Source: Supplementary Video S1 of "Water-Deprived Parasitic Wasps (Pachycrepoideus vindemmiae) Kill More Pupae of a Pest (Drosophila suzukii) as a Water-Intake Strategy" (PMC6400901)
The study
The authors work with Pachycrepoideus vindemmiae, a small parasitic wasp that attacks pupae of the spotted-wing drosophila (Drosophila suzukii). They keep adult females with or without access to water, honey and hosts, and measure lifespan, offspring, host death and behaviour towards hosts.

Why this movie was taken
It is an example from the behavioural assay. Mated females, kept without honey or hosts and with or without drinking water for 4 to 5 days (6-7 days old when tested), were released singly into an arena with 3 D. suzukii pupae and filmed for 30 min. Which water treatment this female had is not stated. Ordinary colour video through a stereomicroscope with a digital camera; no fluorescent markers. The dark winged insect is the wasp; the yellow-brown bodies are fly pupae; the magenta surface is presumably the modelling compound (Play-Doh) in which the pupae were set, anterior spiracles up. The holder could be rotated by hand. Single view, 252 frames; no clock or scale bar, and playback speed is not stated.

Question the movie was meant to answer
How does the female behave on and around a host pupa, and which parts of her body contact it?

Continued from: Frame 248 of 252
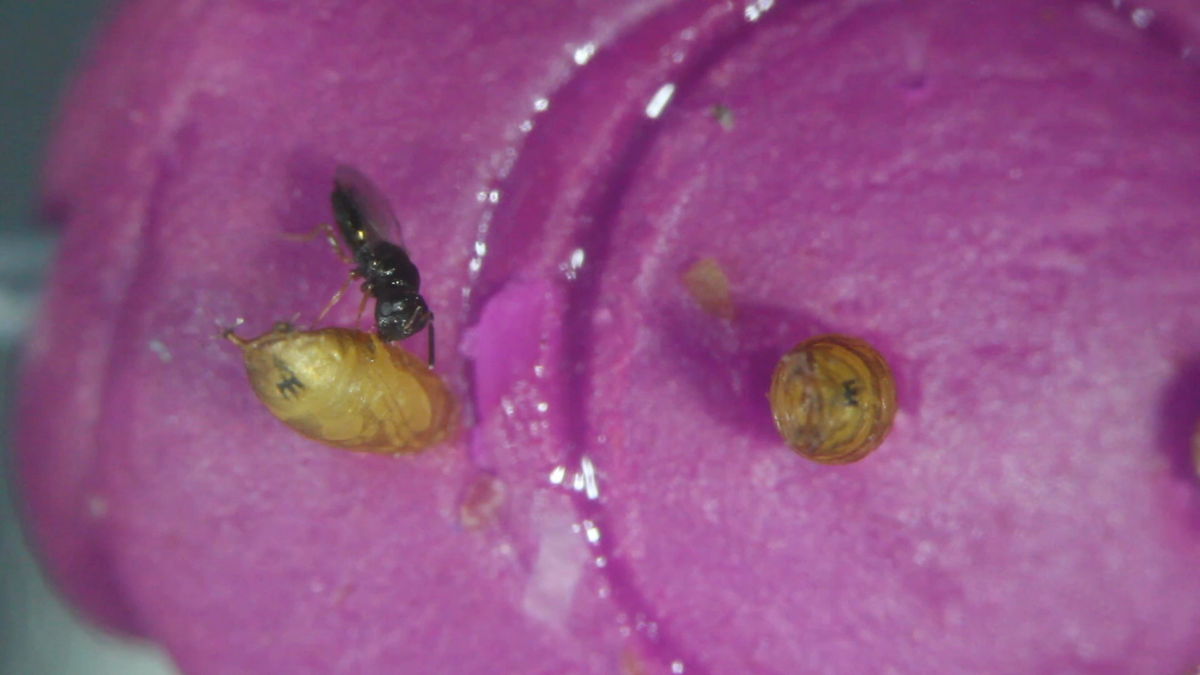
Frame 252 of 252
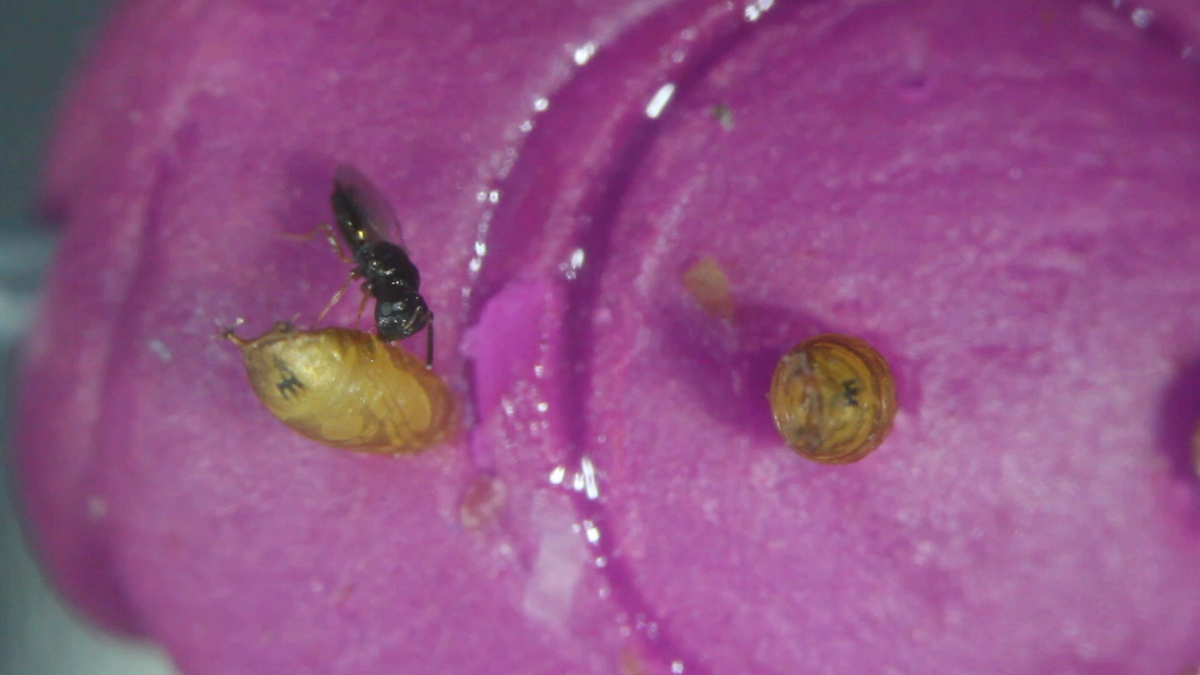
The female does not visibly change over these last frames: her head stays down on the wall at the suspected wound, the visible feet on the host hold their grip, her raised abdomen touches nothing, and her antennae hang still past the host's rear. The bout therefore outlasts the movie, so its full length and what ends it are unknown.

The order of contacts answers the question best: the abdomen was pressed to one site until fluid welled up there, a needle-like ovipositor was drawn out of the drop, antennal search followed, and then the mouth settled on that same fluid. That sequence strongly supports piercing followed by host feeding, which gives females of this species nutrients for reproduction and maintenance (PMC6650059), and perhaps water. Swallowing, envenomation and egg-laying remain unseen. The pupa keeps its shape, so any fluid taken is too little to collapse the stiff puparium, which could also hide shrinkage of the pupa inside.

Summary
A *P. vindemmiae* female opens one fly puparium with her ovipositor and then holds her mouth to the fluid that comes out, so a host that could carry her egg also serves as food. Playback speed is unstated, so times are frame numbers. From frame 1 she grips the host nearly motionless with the rear of her abdomen against it. At frame 31 a glistening drop, probably host haemolymph, appears beneath her and swells until about frame 40. From frame 55 she lifts her abdomen, and at frame 57 a needle-like shaft runs from its underside into the drop; it is out by frame 58. From frame 59 to 120 she backs, advances and turns over the rear half of the host, bending her antennae toward the wall, while the drop flattens. Her mouth meets it at about frames 123 to 124, when its surface deforms, and stays there through frame 252, with abdomen raised and antennae off the wall. The glint of the wet surface shrinks and is gone by frame 200. This fits host feeding, which in this species supplies nutrients for reproduction and maintenance (PMC6650059). Neither pupa nor abdomen visibly changes size.

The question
The movie answers this largely. Her feet hold the host throughout, with one visible hind leg lifted off from about frame 121. The rear of her abdomen is against it from frame 1 to about 54, and her ovipositor is seen leaving the drop at frames 57 to 58. Her antennae work close to the wall during frames 62 to 120, probably touching it. Her head, and so very probably her mouthparts, rests at the drop from about frame 123 to 252. The sequence of ovipositor, antennal search and mouth at one site strongly supports piercing followed by host feeding. Envenomation, egg-laying and swallowing are not visible. One female of unstated water treatment cannot show whether thirst changes this behaviour.

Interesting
1. Fluid escapes while the abdomen is still pressed to the host (frames 31 to 54), well before the shaft is seen leaving the drop. The puncture may leak around the shaft, driven by pressure inside the pupa or by her movements. The drop could also contain wasp secretion, since a related pteromalid secretes fluid along its ovipositor and hardens it into a feeding tube (PMC10408236); here she goes to an open drop and no tube is resolved. Confidence is high for the timing, low for the cause and composition. Dyeing host fluid beforehand would separate these.

2. The female takes several loops to reach a drop she has just left (frames 62 to 122), and it flattens meanwhile. She may lack a precise memory of its position and relocate it by touch or smell, or she may be assessing the host. Confidence is moderate for search, low for cue. Antennal ablation, or sham wounds with and without host fluid, would test it.

3. Her antennae leave the wall once her mouth settles (from about frame 126) and become nearly still after a few free swings, suggesting that mouthpart taste now sustains the bout. Confidence is moderate for the switch, low for the cause. Removing antennae after feeding starts, or offering fluids of different composition through artificial punctures, would test it.

